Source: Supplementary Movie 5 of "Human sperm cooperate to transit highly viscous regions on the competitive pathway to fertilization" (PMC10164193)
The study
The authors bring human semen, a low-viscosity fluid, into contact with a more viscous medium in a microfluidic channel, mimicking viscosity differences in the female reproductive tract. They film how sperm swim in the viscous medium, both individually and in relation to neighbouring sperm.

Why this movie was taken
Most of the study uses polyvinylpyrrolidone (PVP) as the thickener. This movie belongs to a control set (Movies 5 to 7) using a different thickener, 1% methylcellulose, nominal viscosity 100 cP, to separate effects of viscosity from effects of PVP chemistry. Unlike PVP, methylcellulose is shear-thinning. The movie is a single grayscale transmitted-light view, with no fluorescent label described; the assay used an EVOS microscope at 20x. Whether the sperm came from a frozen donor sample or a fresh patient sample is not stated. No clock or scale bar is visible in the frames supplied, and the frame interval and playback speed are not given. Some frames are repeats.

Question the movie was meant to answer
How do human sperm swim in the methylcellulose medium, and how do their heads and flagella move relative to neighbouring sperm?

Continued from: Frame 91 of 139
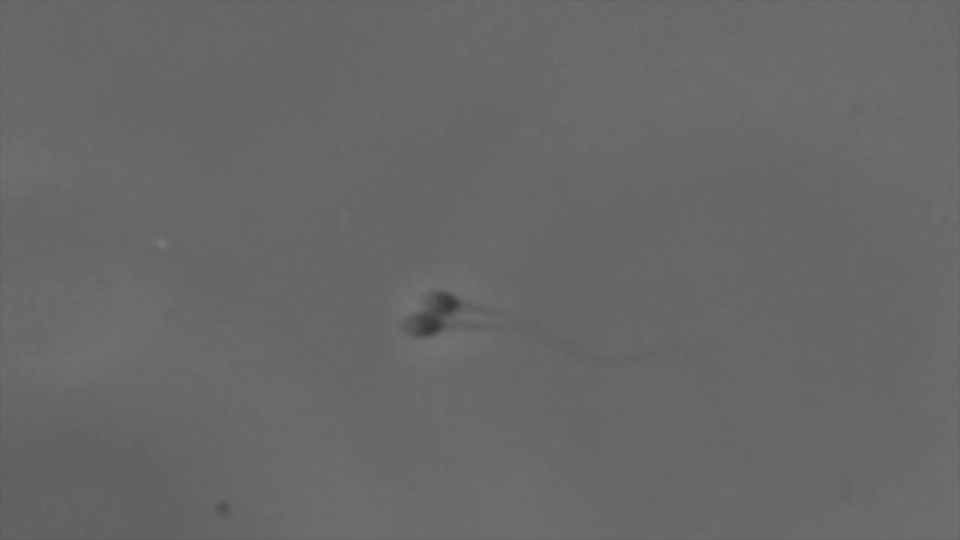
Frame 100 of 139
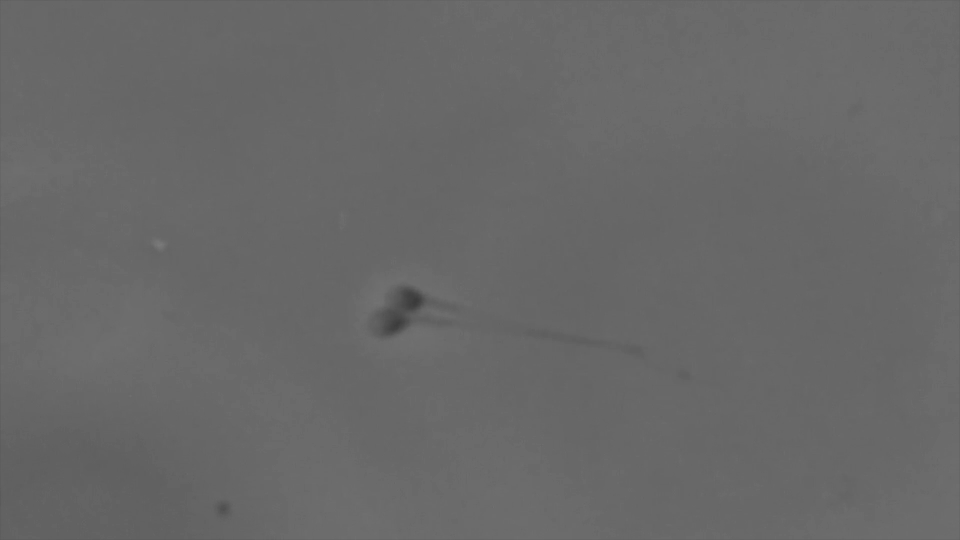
The two sperm hold a side-by-side, face-on arrangement and keep swimming, so they have a quiet phase between rolls. Both heads stay broad, pale in front and dark behind, with almost unchanged stagger, and only yaw slightly. They gain about three-quarters of a head length on still specks. Progress per frame has been similar in recent intervals, through stacking as well as abreast, so the changing arrangement costs little propulsion.

A shared bend repeatedly appears about four head lengths back and next lies one to two head lengths farther tailward, while the separate proximal flagella tilt together; with views close to half a beat apart, the direction is the likeliest reading rather than a measured one. This adds to the evidence for near in-phase beating, though superimposed distal flagella could hide small differences.

In the last step the distal curve abruptly straightens, leaving an isolated dark point beyond it. This resembles the earlier out-of-plane phase: the bend probably now runs steeply in depth rather than stopping. With both heads face-on, its recurrence suggests a three-dimensional beat that could drive another roll.

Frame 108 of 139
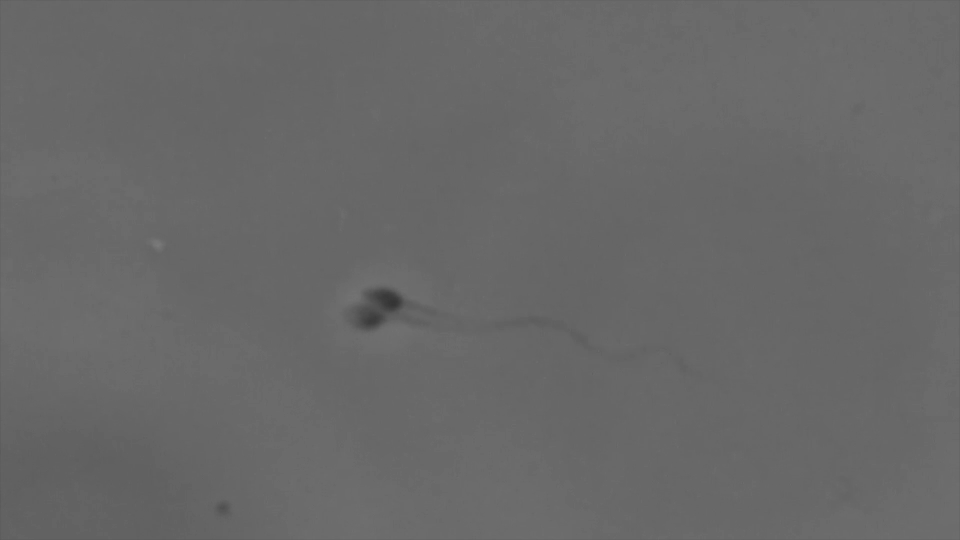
The pair leaves its quiet, face-on phase as the distal beat turns back into the focal plane and another roll probably begins. Their tails first project as a nearly straight line, then a shallow curve appears and the isolated dark point disappears, and finally several alternating bends fill the distal part. The bends return with both cells still advancing, so the straight phase was not dynein arrest; the wave changes too much between distinct views for its direction to be followed here. The flagella stay separate near the necks, then share almost one line through these bends, again fitting near in-phase beating.

The upper, trailing head narrows and darkens first, while the leading head stays paler and flattens less; their centres draw closer. Before the second stack, the trailing cell also turned first but lay below. This order supports the half turn with exchanged sides, and a phase lag between rolling cells in compliant contact. The heads gain about half a head length on nearly still specks.

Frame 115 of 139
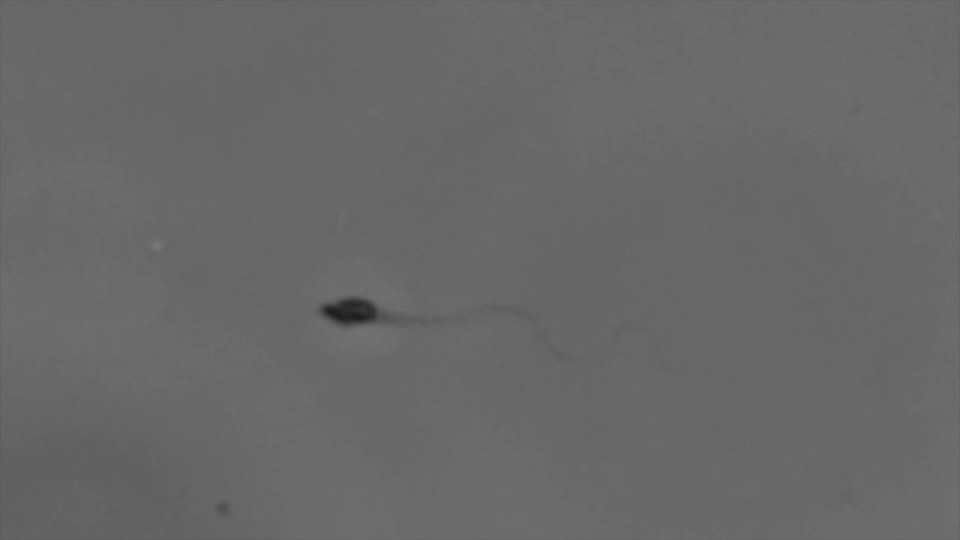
The two sperm roll into a third stack, with one cell again over the other. The trailing head darkens first, then the leader narrows into a dark wedge, repeating the earlier lag. Their sideways separation collapses mainly late in the interval, while the leader's tip stays about as far ahead as before. That fits revolution about the swimming axis better than sliding past each other. The three stacks begin about 50 frames apart, with 27 distinct exposures between each start and the next, so the roll is quite regular, although rocking remains possible.

The proximal flagella draw together until they nearly superimpose behind the necks. In the second stack the flagella bowed apart; here they trace essentially one line as the curve alternates between opposite bends about twice and deepens. This fits near in-phase, dynein-driven beating, though one flagellum could hide behind the other. The pair gains about 0.7 head length on still specks, so stacking again leaves propulsion intact, whether contact is hydrodynamic or flexibly adhesive.

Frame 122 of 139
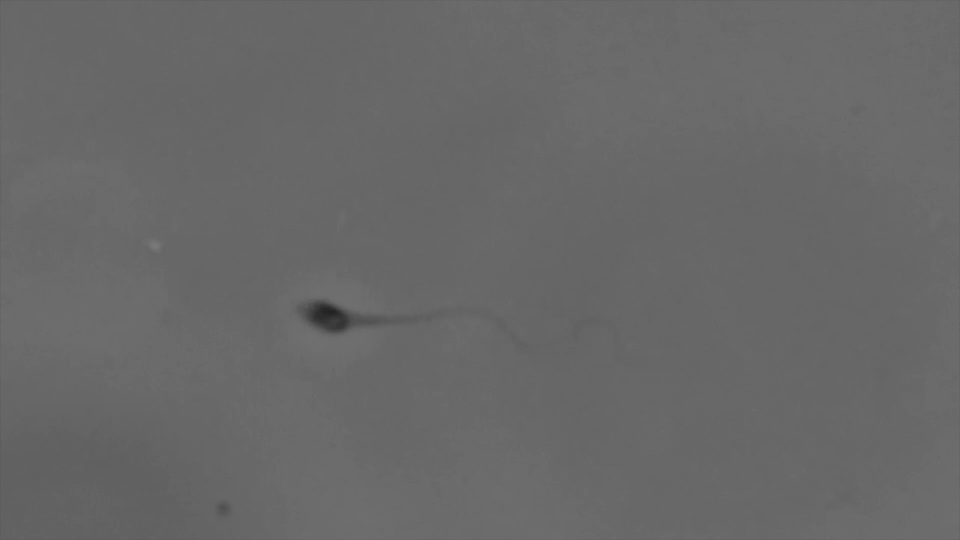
The two sperm stay stacked and keep swimming, and the pair may be starting to roll out on the opposite side. Their heads hold one compact outline with a dark rim and pale centre, as in the second stack, so this look recurs with overlap and does not suggest an acrosome change. Late on, the centre darkens and the front fades, perhaps as the leader rolls or leaves focus. The leader lay lower before stacking, but the leading tip now sits slightly toward the upper side. Whole-head yaw could also do this, but if the leader emerges there, the cells will have exchanged sides once more, as they did through the earlier stacks.

The flagella share a thick proximal line and trace almost one curve through repeated opposite bends, still consistent with near in-phase beating. Each distinct view nearly inverts the one before, so sampling is close to half a beat, and neither the direction of wave travel nor the beat rate can be read from this interval. The pair gains about half a head length on still specks.

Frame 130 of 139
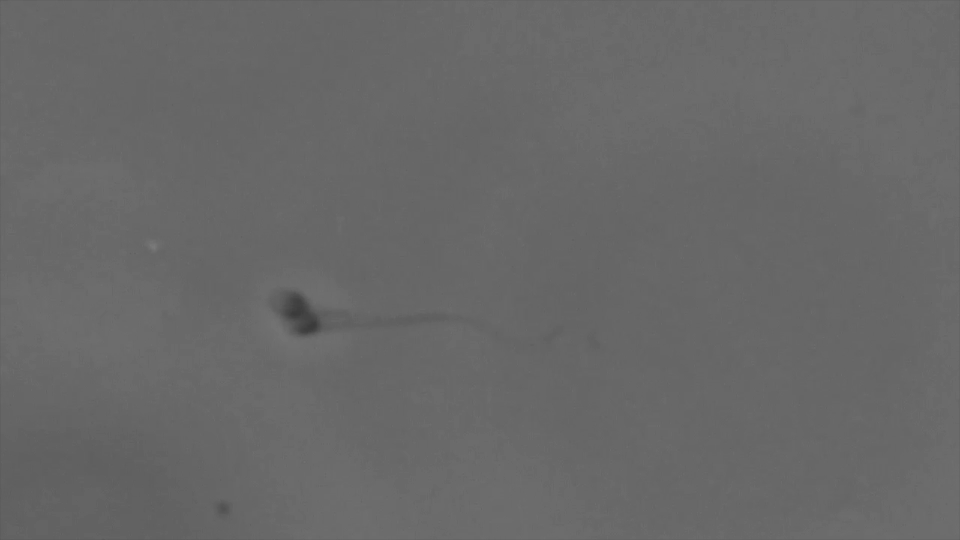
The two sperm roll out of their third stack with the leader now on the upper side, opposite where it entered. Their heads open gradually from one compact outline into two overlapping profiles, and the flagella part behind the necks, so both cells have turned together. The leader lay below before the first stack, above after it, below after the second, and is now above again. Three side exchanges, one per stack, fit one and a half revolutions, but alternating half turns would look the same, because the view does not show which cell passes in front. In other work, every single human sperm that rotated, including in 1% methylcellulose, turned in the same direction (PMC10729817); if paired cells keep that handedness, continued revolution is likelier than rocking. The leader stays fairly broad with a pale front, unlike the narrow leader leaving the first stack, again favouring compliant contact.

The proximal flagella tilt together between opposite curves about twice, then converge into nearly one line, consistent with near in-phase beating. By the end, the wave is still visible but shallower, and its tip breaks into short dark segments, probably because it bends out of the focal plane. The pair gains about two-thirds of a head length on still specks, so propulsion continues.

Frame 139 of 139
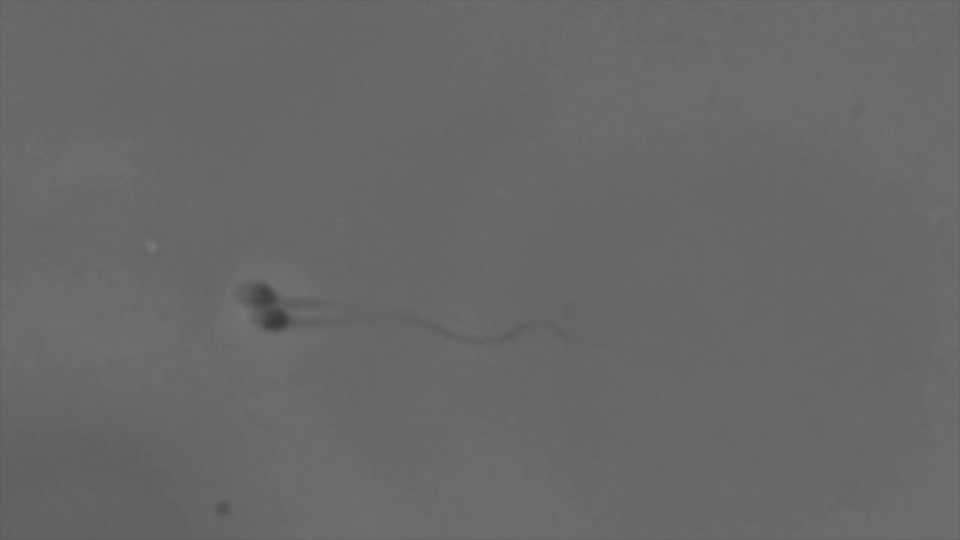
The two sperm complete their roll into a side-by-side, nearly face-on pair. Both heads show a broad, pale front, and their sideways separation grows by roughly a third, mostly early on, while the upper cell keeps its lead. An earlier abreast phase looked similar with the leader below, so this again fits repeated half turns, of unresolved direction, in compliant contact.

The distal beat first projects as an almost straight line with isolated dark points, then as alternating bends in the last step, so it was probably bending in depth rather than stopping. The separate proximal flagella tilt together and join in one shared wave, consistent with near in-phase beating. The pair gains about three-quarters of a head length on nearly still specks.

This pair therefore swims together through repeated rolls without PVP. One pair in one medium cannot show that viscosity causes the coordination, or separate hydrodynamic coupling from flexible adhesion.

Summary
Each sperm turns ATP-driven dynein sliding along its axoneme into bending waves, and drag on those bends pushes the cell through the medium. In this movie, two sperm swim as one staggered, touching pair from frame 1 to frame 139. After early stage shifts (frames 2–27), the specks are almost still, so the advance is mostly propulsion. Relative to them, the pair gains about 11.5 head lengths along a nearly straight path, at roughly 0.07–0.11 head length per frame whether the cells are abreast or stacked.

The proximal flagella stay nearly straight and tilt together, while larger bends form distally (frames 27–43, 84–98, 108–130). The pair also rolls. Its heads stack into one compact profile around frames 17–25, 64–76 and 113–122, and two cells re-emerge each time, with the leader on the other side. They lie abreast and nearly face-on around frames 41–47, 91–104 and 132–139. The distal wave sometimes flattens in projection (frames 45–49, 76, 100–102, 135–137) but returns, so it was probably bending in depth rather than stopping.

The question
The movie answers this partly. In 1% methylcellulose, these sperm swim steadily forward with a stiff-looking proximal flagellum and a mainly distal beat. Their heads stay in contact, yaw slightly together and roll unequally. Their proximal flagella swing together, and their distal flagella often trace one wave, which supports near in-phase beating (frames 27–45, 84–98, 108–130). Bowing apart before and during the second roll (frames 51–78), and briefly in the first (frames 17–21), shows that the match is imperfect. Distinct views fall close to half a beat apart, so the beat rate is not measured and tailward travel is clear only around frames 36–43. PVP is therefore not required for this paired swimming, and another movie of the same control set also shows a touching pair travelling among single sperm. With one pair here, already together at the start, and no low-viscosity comparison, the movie cannot show that viscosity causes pairing, how pairs form, or whether fluid coupling or flexible adhesion holds them. Methylcellulose is also weakly elastic. Simulated human sperm clustered more with the waveform recorded in 1% methylcellulose than in watery medium, partly because yaw is suppressed (PMC6197292), whereas bull sperm clustered in an elastic medium but not in PVP (PMC5466690), so viscosity and elasticity remain to be separated.

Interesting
1. The leader changes sides through every stack (below in frames 1–16, above in 27–62, below in 78–111, above from 122) while staying ahead, and the stacks begin 27 distinct exposures apart. This fits regular half turns about a shared axis. Single human sperm that rotate all turn in one direction, also in 1% methylcellulose (PMC10729817), so continued revolution is likelier than rocking. I am fairly confident of the exchanges and moderately of the revolution, because stacking hides cell identity and direction. Labelling the two sperm differently and imaging them in 3D would resolve both.

2. The trailing head turns edge-on before the leader around the second and third stacks (frames 51–62, 78–86, 108–113), and the pair opens differently after each stack. Contact may be compliant, with each cell rolling partly on its own. I am fairly confident that a rigid bond is wrong, but less sure that the lag is a fixed property. Micropipette separation, or blocking surface adhesion, would test for a bond.

3. The distal wave is nearly invisible at frames 100 and 135–137 but clear at frames 95 and 139, although both heads look nearly face-on each time, and it also flattens in a stack (frame 76). The beat plane may twist relative to the head, or the beat may be three-dimensional. My confidence is low to moderate, since sampling is sparse. High-speed holographic tracking of the flagella could test this.

